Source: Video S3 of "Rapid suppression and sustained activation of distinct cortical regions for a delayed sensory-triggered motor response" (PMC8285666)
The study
The authors train head-restrained mice to report a brief deflection of the right C2 whisker by licking after a 1-s delay, and map cortical activity before and after whisker training.

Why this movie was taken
It is one of a set of wide-field calcium movies covering novice and expert mice, hit and miss trials. This one is labelled Novice, Miss: mice pretrained only with visual and auditory cues, in trials where the whisker stimulus came but they did not lick in the response window. Transgenic mice express the red calcium indicator RCaMP in pyramidal neurons; the left dorsal cortex is imaged through intact skull, tilted 24 degrees. It is an average of 62 sessions (seven mice), not a single trial. Colour shows ΔF/F0, −0.5% to +1.5% (red apparently increase, blue decrease). Green lines: Allen atlas area borders; "+": bregma. Printed clock: time from visual cue onset; whisker stimulus at 1000 ms, auditory cue at 2000 ms. 10 ms per frame, slowed 2.5 times. Scale bar 1 mm.

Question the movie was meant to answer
Where and when does cortical calcium signal change, if at all, during novice miss trials, and how does this compare with novice hit trials?

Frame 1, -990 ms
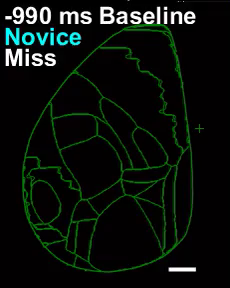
The system is the left dorsal cortex of a head-restrained mouse, from frontal motor areas through the somatosensory areas, with the large barrel field, to visual cortex at the back, auditory cortex at the side and retrosplenial cortex along the midline. Its pyramidal neurons carry RCaMP, which brightens when spiking and dendritic calcium entry raise intracellular calcium, so each point pools many cells and their processes, weighted toward superficial layers, and lags spiking. From other work, C2 whisker deflection travels through brainstem and thalamus to the contralateral barrel cortex, then reaches secondary somatosensory and whisker motor cortex within tens of milliseconds, while planning and executing licks engages frontal and tongue-jaw motor areas. These mice know the visual and auditory cues, but the whisker has no learned meaning: in this task novices lick equally in trials with and without it [PMC9187120]. A miss is thus more a failure to answer the sound than to report the whisker, and the movie asks how far a whisker signal spreads when no lick follows.

At −990 ms every area sits at zero, including visual and barrel cortex. This probably reflects how the average is referenced rather than a quiet brain, since the companion averages of the set open equally flat. ΔF/F0 is measured against resting fluorescence, so neurons can be firing, and averaging 62 sessions reduces spontaneous activity not locked to the trial without necessarily removing it. This moment marks the zero point and does not yet show how much the resting signal drifts.

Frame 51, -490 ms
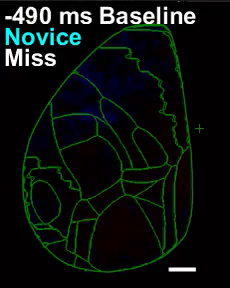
The cortex is still waiting for the trial to begin, and its pyramidal neurons show only weak, drifting calcium fluctuations with no cue to drive them. Visual cortex and its neighbouring areas dip slightly below reference almost from the start, reach about −0.09% around −740 to −660 ms, then recover within about 150 ms and sit at or marginally above reference by −490 ms. The mouth and nose somatosensory areas and adjacent lateral frontal motor cortex also go faintly negative and remain patchily so, while barrel cortex stays near zero.

Neighbouring areas moving together probably reflects slow, shared ongoing activity, perhaps tied to arousal or small face movements, though a residual blood-volume signal could contribute. A visual-cue response is ruled out, since the cue is still half a second away. Some spontaneous activity thus survives the averaging, and drifts of up to about 0.1% set the noise floor that later evoked responses must exceed. The display scale is three times finer for decreases than for increases, so dips look larger than rises of the same size.

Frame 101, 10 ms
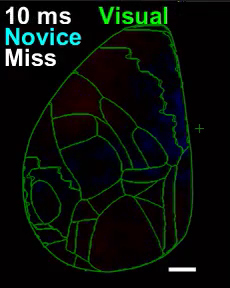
The visual cue has just come on, but the cortex has not yet answered it. At 10 ms, visual cortex is only marginally above reference, and retinal and thalamic relay plus RCaMP's rise time need longer than that.

The preceding half second shows ongoing activity shifting between networks. Mouth and nose somatosensory cortex and lateral frontal motor cortex dip together, most strongly near −410 ms, then return and sit slightly positive from about −160 ms. Visual cortex rises weakly around −320 to −240 ms and fades before the cue, so this is not evoked. By −70 ms medial frontal, limb and barrel cortex are slightly negative, and partly recover by 10 ms.

The face areas and lateral motor cortex change sign together, which fits their known coupling and perhaps small orofacial movements; arousal or blood volume could also contribute. Barrel cortex is thus slightly below reference, a starting level to remember when judging its whisker response.

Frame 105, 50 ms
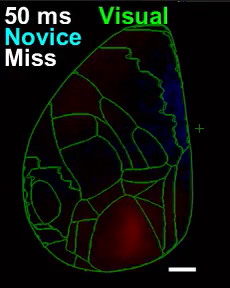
Primary visual cortex has begun to answer the cue. Its pyramidal neurons stay near reference through 30 ms, rise faintly at 40 ms, then brighten steeply by 50 ms in a front-to-back elongated patch in the medial half of the area. This delay fits phototransduction and retinal processing, relay through the visual thalamus to cortex, and RCaMP's rise time. The rise, to about 0.17%, is already twice the largest earlier positive drift and far faster, so it is an evoked response.

Because mouse visual cortex maps the temporal visual field medially, the patch probably reflects a light placed toward the right periphery, though a diffuse flash could also recruit the area unevenly. Medial and lateral higher visual areas and posterior retrosplenial cortex are only slightly positive. They may be starting to receive visual cortical output, but scattered light from the patch could add to this.

Barrel cortex has returned to about reference, while medial frontal cortex stays slightly negative as before the cue, so the response remains essentially visual.

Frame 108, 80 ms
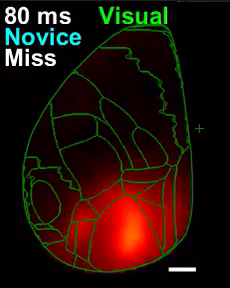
The visual response is growing steeply and now engages a network of visual areas. In primary visual cortex, pyramidal calcium climbs with every 10 ms step and peaks in the same medial patch, so thalamic drive, probably amplified by local recurrent excitation, keeps recruiting the same map region while RCaMP integrates the spikes.

A second focus emerges in the lateral higher visual areas from about 60 ms and is distinct by 70–80 ms. Dimmer lateral primary visual cortex separates the two, so scattered light alone cannot explain it; these areas are probably driven by primary visual output, perhaps with higher-order thalamic input. Their map mirrors that of primary visual cortex, so paired medial and lateral foci support a light in the temporal visual field.

Anterior and medial higher visual areas and posterior retrosplenial cortex also rise, more diffusely. The posterior rim of barrel cortex brightens weakly, through spread or scatter, while most of it stays near reference. Anterior retrosplenial and posterior medial frontal cortex swing from slightly negative to slightly positive between 50 and 80 ms. The frontal change is still of drift size, but its steady climb may be the first medial spread of the visual signal.

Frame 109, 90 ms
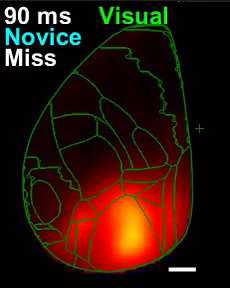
Primary visual cortex is still gaining calcium, with no sign of a plateau at 90 ms. In this single 10 ms step its medial patch brightens markedly around the same peak, and strong signal now reaches the area's anterior tip. Because RCaMP integrates spikes and lags them, this climb means that recent firing still outweighs calcium clearance; the firing rate itself may already have peaked. The stationary peak suggests that the same map region is being driven harder, with recruitment of its flanks, rather than a wave travelling across the cortex.

The lateral higher visual focus strengthens more modestly and stays separated by dimmer lateral primary cortex. Anterior and medial higher visual areas and posterior retrosplenial cortex also rise, consistent with visual output reaching them, though light scattered from the brighter patch must contribute. The posterior rim of barrel cortex brightens along the visual border while its core stays near reference, which looks like spread from visual cortex.

Posterior medial frontal motor cortex, beside the midline, reaches about 0.1%, now beyond its earlier drift, and anterior retrosplenial cortex somewhat more. Nose cortex, as far from the visual patch, stays near 0.03%, so scatter alone does not explain the medial rise: a medial path is beginning to carry the visual signal forward. Lateral frontal and mouth cortex remain within drift, so nothing resembles lick preparation.

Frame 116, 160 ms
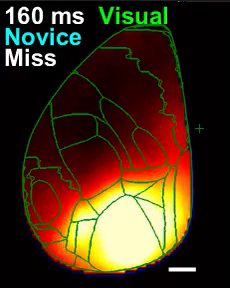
The visual response now fills the visual network and spreads far along the medial cortex ahead of it. Primary visual calcium climbs past the top of the display range, first in its medial patch around 110 ms and across most of the area by 130–160 ms, so its peak can no longer be read. The widening saturated zone therefore partly reflects amplitude and scatter, not necessarily newly recruited cells. Medial and anterior higher visual areas rise strongly, and the lateral focus is still recognisable. The saturated zone is still widening at 160 ms, so calcium influx continues to outpace clearance.

The medial rise that began by about 90 ms now becomes prominent: between 90 and 160 ms, anterior retrosplenial cortex climbs from about 0.2 to 0.7% and posterior medial frontal motor cortex from about 0.15 to 0.5%. Barrel cortex rises much less, to roughly 0.25% toward the visual border and 0.1–0.15% in its core, and nose cortex hardly changes, so scatter alone cannot explain this medial path. Known visual–retrosplenial–cingulate/secondary motor connections probably carry it, perhaps supporting orienting or attention to the familiar cue. Lateral frontal and mouth areas rise only faintly, giving no clear sign of lick-related activation.

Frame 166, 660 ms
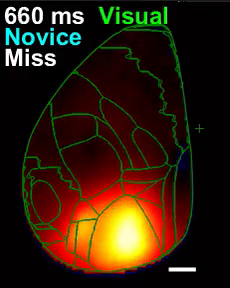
The visual response peaks and then collapses back toward its origin, fastest along the medial path. The visual zone above the display range is widest near 260 ms. Retrosplenial cortex and posterior medial frontal motor cortex brighten further to about 240–280 ms, weaken by 330 ms and have largely lost their signal by 490 ms. Anterior retrosplenial cortex dips slightly below reference by 660 ms. Pyramidal cells there probably fired only a brief burst, followed by inhibition or reduced drive, though a delayed blood-volume increase absorbing light could also cause the dip.

Primary visual calcium clears more slowly, shrinking around the original medial patch, which is still near the top of the range at 660 ms, although the light in this task lasts only 200 ms [PMC9187120]. The lateral higher visual focus also persists. Slow RCaMP decay from a larger, unreadable peak contributes, and continued firing may too.

Barrel cortex rises modestly, to about 0.4% toward its visual border and 0.2% in its core near 280 ms, then falls; spread from visual cortex probably accounts for much of it. Nose and forelimb cortex rise later and less, to 0.1–0.2% around 330–490 ms, perhaps with small movements. Frontal cortex beyond the medial strip is only weakly positive, with no sign of lick preparation.

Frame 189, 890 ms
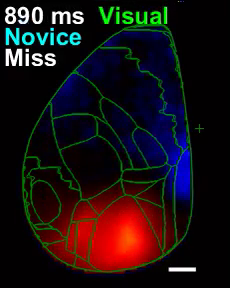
Activity left by the visual cue is fading while medial and frontal cortex slip below reference. Primary visual calcium falls steadily around an unmoving medial peak, to roughly half its 660 ms level, and the lateral higher visual focus fades with it. This suggests calcium clearance and RCaMP decay now outweigh new influx, though some firing may continue.

The anterior retrosplenial dip deepens to about −0.15% and spreads backward and into adjacent medial frontal motor cortex. Lateral frontal and mouth areas turn weakly negative from about 810–850 ms, followed by limb cortex by 890 ms. Reduced drive or inhibition after the cue could explain the medial dip, but the lateral areas barely responded earlier, so a shared arousal or movement decline, or delayed blood-volume absorption, is also plausible. The frontal changes are weak, but the retrosplenial dip exceeds earlier drift.

Barrel cortex passes through reference as visual spillover recedes and is still falling, so 110 ms before whisker deflection its baseline is not yet steady. No lick-preparatory rise is visible.

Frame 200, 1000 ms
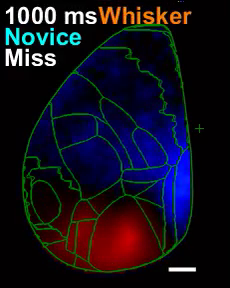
The whisker has just been deflected, but barrel cortex has not yet answered: at 1000 ms the signal has had no time to pass through brainstem and thalamus or to raise RCaMP fluorescence. Barrel cortex is instead still drifting down, slipping weakly below reference from about 930-950 ms to about −0.05%, so its whisker response should be judged as a rise from this level.

The decline is now widespread. The retrosplenial dip deepens to about −0.2% and extends backward along the midline, while limb and trunk somatosensory cortex and the adjoining parietal areas turn negative. Because areas with little visual response also fall, a shared cause such as lower arousal, less movement or delayed blood-volume absorption seems likelier than local post-cue inhibition alone.

Primary visual calcium keeps fading around its fixed medial peak, with the lateral focus, as RCaMP decays; the shared decline may hasten this. Frontal cortex shows no lick-preparatory rise.

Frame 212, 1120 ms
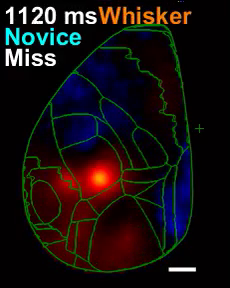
The whisker deflection has reached cortex and evokes a strong but largely sensory response, even though no lick follows. Pyramidal calcium in posterior barrel cortex lifts toward reference by 1020 ms, forms a compact focus by 1030 ms, climbs steeply to about 0.95% by 1080–1100 ms and is just starting to fall by 1120 ms. This timing fits brainstem-thalamic relay, and the stationary focus probably marks the C2 column, with flanks recruited by horizontal connections and widened by scatter. A second, weaker focus, distinct by 1050–1060 ms, appears in secondary somatosensory cortex, probably driven by barrel cortex and thalamus.

Medial frontal motor cortex rises by about 0.1% between 1040 and 1120 ms, around where whisker motor cortex lies (about 1 mm anterior and lateral to bregma; PMC9187120). This is small, but larger than the changes this area made before the cue, so weak whisker-to-motor transmission is likely. Retrosplenial, limb and trunk cortex climb back toward reference at the same time, so a broad medial alerting effect may add to it. Nose, mouth and lateral frontal areas recover briefly, then dip by 1100-1120 ms, by no more than earlier drift. Surround inhibition could explain the dip beside the barrel focus, but not easily the frontal one. Visual calcium keeps fading.

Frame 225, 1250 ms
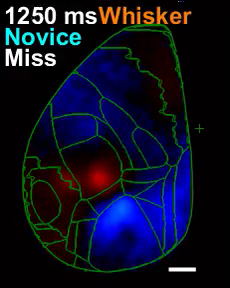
The whisker response is now fading without strong further spread. Pyramidal calcium in barrel cortex falls around the same focus to less than half its peak by 1250 ms, and the secondary somatosensory focus weakens with it, so whisker-driven firing was probably brief and RCaMP decay now outpaces calcium entry. Medial frontal cortex stays about 0.1% above its pre-whisker level.

Visual cortex meanwhile drops below reference. Anterior and anterolateral primary visual cortex, nearest the barrel field, falls more steeply from about 1140 ms and reaches roughly −0.25% by 1250 ms, when the dip extends into medial visual, parietal and retrosplenial cortex. The original cue patch falls last, probably because its residual calcium offsets the drop. Two causes fit. In other work, whisker stimulation suppresses visual responses in the part of primary visual cortex close to barrel cortex, through local fast-spiking interneurons [PMC11003985], and the anterior onset some 140 ms after deflection would suit this. Delayed blood-volume absorption or inhibition after the visual cue could instead be unmasked as cue calcium clears. The fixed interval between cue and whisker prevents a choice.

Lower limb, trunk and retrosplenial areas decline again after their recovery. Nose, mouth and lateral frontal areas stay slightly negative, about at the limit of earlier drift, and no lick-preparatory rise emerges.

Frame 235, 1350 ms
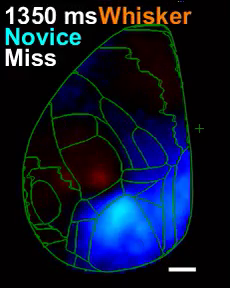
The visual network keeps sinking while the whisker response drains away. The dip stays deepest in anterior primary visual cortex, at about −0.35%, but the old cue patch now falls fastest and is clearly negative too, as its residual calcium clears. Retrosplenial cortex sinks further and lateral higher visual areas join in. This sustained fall across the visual–retrosplenial network, with the retrosplenial dip predating deflection, fits delayed blood-volume absorption or prolonged post-cue inhibition at least as well as whisker-triggered suppression, which may have added to it.

Barrel cortex fades around its fixed focus, as does secondary somatosensory cortex, consistent with RCaMP decay without renewed firing. Nose cortex turns faintly positive, while mouth and lateral frontal areas recover toward reference, so their dip was transient. Limb, trunk and posterior medial motor areas remain negative. Faint positivity persists in anterior frontal cortex, but within earlier drift, giving no convincing sign of lick preparation.

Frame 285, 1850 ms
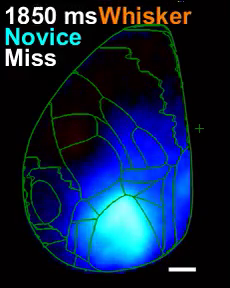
The cortex ends the whisker-to-auditory delay with no visible stored trace of the whisker. Pyramidal calcium at the barrel focus is almost gone by 1430 ms. By 1520 ms the surrounding barrel cortex is below reference and the focus is only less negative; by 1600 ms that remnant has vanished. Secondary somatosensory cortex also falls to or slightly below reference, and medial frontal motor cortex sinks back below it.

Primary visual cortex sinks fast until about 1600 ms, then nearly plateaus around −0.45%, close to the display floor. Its deepest point stays in anterior visual cortex, while the centre and the former cue patch catch up as residual cue calcium clears. A deep, slow trough in the area most strongly driven by the cue favours delayed blood-volume absorption or lasting post-response inhibition over a brief whisker effect; even calcium-insensitive GFP dims in visual cortex during visual stimulation, through haemodynamic occlusion [PMC12119086]. Retrosplenial cortex partly recovers after about 1600 ms, while posterior barrel and lower limb cortex sink further, so the areas do not share one time course.

Nose, mouth and lateral frontal areas only fluctuate, and the faint anterior frontal positivity shrinks. With 150 ms until the auditory cue, no lick preparation is evident.

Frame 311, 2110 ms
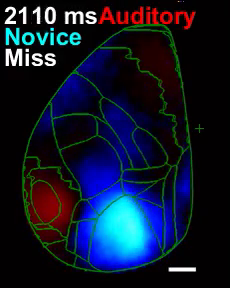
The auditory cue has reached cortex and ended a decline that was still spreading. Until about 1980 ms, retrosplenial, limb and parietal areas sink further and nose, mouth and frontal areas turn negative, so the retrosplenial recovery I noted did not last.

Auditory cortex is unresponsive at 2030 ms, starts to rise at 2040 ms, shows a focus over its primary area by 2050–2060 ms, and brightens into surrounding auditory areas by 2110 ms. This fits fast relay through brainstem, midbrain and auditory thalamus, with RCaMP adding lag.

Retrosplenial and posterior medial frontal cortex turn upward almost as early, from about 2040–2050 ms, and rise sharply from 2070 to 2110 ms together with lower limb, trunk and parietal areas; medial frontal cortex becomes faintly positive. A change this fast implies neural activity rather than blood volume alone, and its near-simultaneous onset suggests input parallel to auditory cortex: broad alerting drive, or small body movements, which sounds commonly evoke in head-fixed mice [PMC9905016].

Visual cortex recovers only at its margins. Mouth and lateral frontal areas stay negative, giving no sign of lick activation there.

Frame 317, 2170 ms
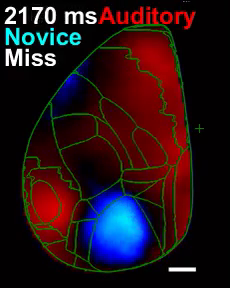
The auditory cue now engages most of the dorsal cortex. Auditory cortex keeps gaining calcium around its primary-area focus, while medial and anterior frontal motor cortex rises steadily. Retrosplenial cortex crosses reference at about 2120 ms and is clearly positive by 2140-2150 ms, and limb, trunk and parietal areas follow the same course. Barrel cortex only regains reference.

Strong signals separated by weakly responding cortex rule out scatter from auditory cortex. Direct auditory input to medial frontal cortex, plus thalamic or neuromodulatory alerting, probably drives them, though small body movements could contribute. The whisker engaged frontal cortex only weakly, so the familiar cue may carry learned significance, but a salient sound could do this too.

Visual cortex stays deeply negative, but even its core is now lifting, as if fast excitation were added to a slow residual trough. Lateral frontal and mouth negativity shrinks to a persistent lateral patch, so the frontal rise spares mouth cortex and looks cue-related rather than lick execution. It does include anterior frontal cortex about where the lick-planning anterior lateral motor cortex should lie, at roughly 0.4%, so a partial response to the learned go signal that does not reach movement remains possible.

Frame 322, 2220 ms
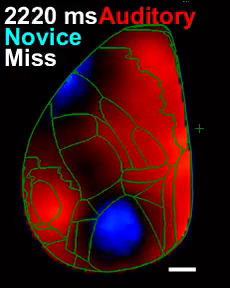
The sound-evoked response has shifted its weight from auditory cortex to the midline. Retrosplenial and adjoining posterior medial frontal cortex brighten fastest, matching or exceeding auditory cortex by 2220 ms, while the auditory focus gains only modestly. Medial and anterior frontal, limb, trunk and parietal areas also keep rising. The visual cue engaged this same medial path, suggesting a shared alerting or orienting network, probably carried by retrosplenial-cingulate-secondary motor connections, although small body movements could add to it.

The visual trough shrinks and shallows at every step, faster than a slow blood-volume recovery alone would predict, so added excitation probably contributes. Barrel cortex turns faintly positive except for a patch near reference.

Lateral frontal and mouth cortex instead deepens and widens its dip, mostly after 2200 ms, so the shrinkage I noted was temporary. This opposite change argues against uniform brain-wide excitation and probably reflects inhibition or withdrawn drive in orofacial cortex, consistent with no lick, although it lies at the window's edge.

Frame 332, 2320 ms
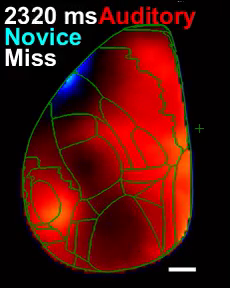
The sound-evoked excitation now lifts visual cortex out of its long trough, while the response elsewhere approaches a plateau. The core of primary visual cortex climbs from clearly negative to about reference between 2220 and 2270 ms, then turns faintly positive, rising more slowly. That rebound follows hundreds of milliseconds of depression and is too fast for blood-volume recovery alone. Arousal, cross-modal input or movement probably adds spiking to whatever slow component remains; in other work, sound-evoked activity in mouse visual cortex is largely predicted by small sound-triggered body and whisker movements [PMC9905016]. A near-zero signal thus need not mean resting activity.

Auditory, retrosplenial and posterior medial frontal cortex gain calcium until about 2290–2300 ms, then change little, as new influx and clearance approach balance. Limb, trunk and parietal areas also strengthen, possibly with body movement, whereas barrel cortex gains only 0.2–0.4% on its pre-sound level and stays near reference at its centre.

The mouth and lateral frontal dip sharpens until about 2270–2290 ms, then its medial flank recovers, leaving a strong lateral remnant. This local depression gives no sign of lick-related activation there, though edge effects may exaggerate it.

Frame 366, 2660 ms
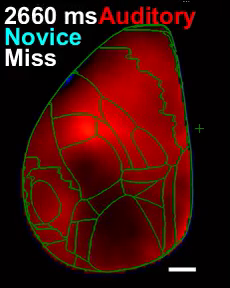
The sound response is draining from auditory and midline cortex while a late focus grows in nose somatosensory cortex. Auditory, retrosplenial and posterior medial frontal signals weaken from about 2380 ms and lose roughly 40–50% of their strength by 2600 ms, consistent with brief firing followed by calcium clearance and RCaMP decay. Primary visual cortex eases back to about 0.1%, still well above its pre-sound trough, so most of its recovery holds.

Nose cortex, already rising since about 2250 ms, strengthens further, forms a distinct focus at its medial border by 2490 ms, peaks around 2550-2600 ms at about 0.65% and barely weakens by 2660 ms. Rising while auditory signal falls, it cannot be residual sound response or scatter. Forelimb cortex plateaus at about 0.5% and mouth and adjacent lateral motor cortex reach 0.3–0.4% over the same period, so a broad orofacial-forelimb territory is engaged. It probably reports sensory feedback from small facial or forelimb movements, such as sniffing, after the alerting sound, though central orofacial drive is possible. Barrel cortex rises less and its core least, which argues against vigorous whisking but not against small whisker movements.

The mouth and lateral frontal dip largely resolves, and its medial side turns positive. This late orofacial activation stays moderate, consistent with no lick.

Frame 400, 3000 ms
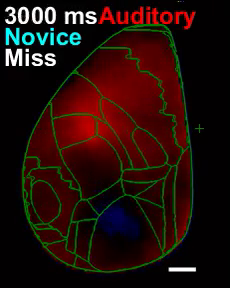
The sound-evoked state is winding down across the cortex, while the nose area holds its signal longest. Pyramidal calcium falls steadily in frontal motor, limb and trunk, and auditory cortex, leaving only weak positivity a second after the cue. The shared, gradual fall suggests that clearance and RCaMP decay outweigh new influx.

The nose focus stays fixed, changes little until about 2770 ms, then fades slowly to about 0.4%, remaining the strongest signal, with weaker activity in adjoining mouth, forelimb and lateral motor cortex. Continued sensory feedback from small facial movements probably sustains it, though slow decay from its late peak contributes. The lateral frontal dip is gone by about 2890 ms. The moderate mouth and lateral motor signal fades without a new rise, consistent with no lick.

Anterior primary visual cortex slips weakly below reference from about 2830 ms and stays there after 2890 ms. The dip is only about 0.05%, no larger than pre-cue drift, so it should not be over-read. The earlier trough was deepest nearby, so its slow component may be reappearing as sound-driven excitation drains; new inhibition or delayed blood-volume absorption after the sound is also possible. Barrel cortex sinks back to within about 0.1–0.2% of reference.

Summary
Pyramidal neurons of the left dorsal cortex relay each stimulus from its primary sensory area to connected areas, and RCaMP reports their calcium with a lag. Before the cue, only drifts of up to about 0.1% appear.

The visual cue drives primary visual cortex by 50 ms, lateral higher visual areas by 60-80 ms, and retrosplenial and posterior medial frontal cortex by about 90 ms. The medial response is largely gone by 490 ms, while visual calcium fades more slowly.

Whisker deflection at 1000 ms evokes a compact barrel focus by 1030 ms and a secondary somatosensory focus by 1050-1060 ms. Barrel calcium peaks near 0.95% at 1080-1100 ms, then fades, with only about 0.1% rise in medial frontal cortex. Visual cortex sinks into a trough of about −0.45%, steepening from 1140 ms.

The auditory cue activates auditory cortex from 2040-2050 ms and, almost as early, retrosplenial and medial frontal cortex, then limb and trunk cortex, and lifts visual cortex to reference by about 2270 ms. A nose-area focus peaks near 2550-2600 ms and outlasts the other responses.

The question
The movie shows clearly where and when average calcium changes in novice misses; the comparison needs the companion novice-hit average. Against it, the early sensory responses are similar. The barrel focus peaks at about 0.95% here and 1.0% in hits, rising 0.98% versus 1.14% from its pre-whisker level, and medial frontal cortex rises 0.12% versus 0.17%. Misses therefore do not reflect loss of whisker input. Novices lick equally with and without the whisker stimulus [PMC9187120], so a miss is mainly a failure to answer the sound.

The large difference follows the sound. In misses, anterior frontal cortex is at or just below reference before the sound and reaches 0.4% at 2170 ms and nearly 0.6% by 2320 ms, with mouth cortex at or below reference. In hits, frontal cortex is already about 0.1% positive before the sound, reaches 1.2% at 2170 ms and exceeds the 1.5% display limit, as does most of the dorsal cortex by 2320 ms, including mouth cortex. Licking and its feedback probably account for much of that. Averaging may hide variable activity in single sessions.

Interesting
1. Primary visual cortex stays depressed from about 1250 to 2200 ms. The trough also occurs in the novice-hit and expert averages, shallower in expert misses, so it does not depend on the miss. It could be delayed blood-volume absorption, lasting post-cue inhibition or whisker-driven suppression, known for visual cortex near the barrel field [PMC11003985]. I am confident of the trough, not its cause. Haemodynamic correction, electrophysiology and trials without the whisker stimulus would separate these.

2. The visual and auditory cues both engage retrosplenial and medial frontal cortex strongly, whereas the whisker does so only weakly. This path may carry learned cue significance, or simply stimulus salience or movement; small body movements explain much sound-evoked activity in mouse visual cortex [PMC9905016]. My confidence is moderate. Untrained mice, matched stimulus intensities and body video would test it. In the companion expert misses the whisker-evoked medial frontal rise is no larger, about 0.1%, whereas in expert hits it is larger and keeps growing through the delay.

3. Mouth and lateral frontal cortex dips around 2220-2290 ms while the midline rises, then nose cortex brightens late, with weaker mouth, forelimb and lateral motor activity. The dip may be withdrawn orofacial drive, and the late activity feedback from sniffing or other small movements. I am fairly sure of the late focus, less of the dip near the window's edge. Face video, sniff recording and single-unit recordings could test both.

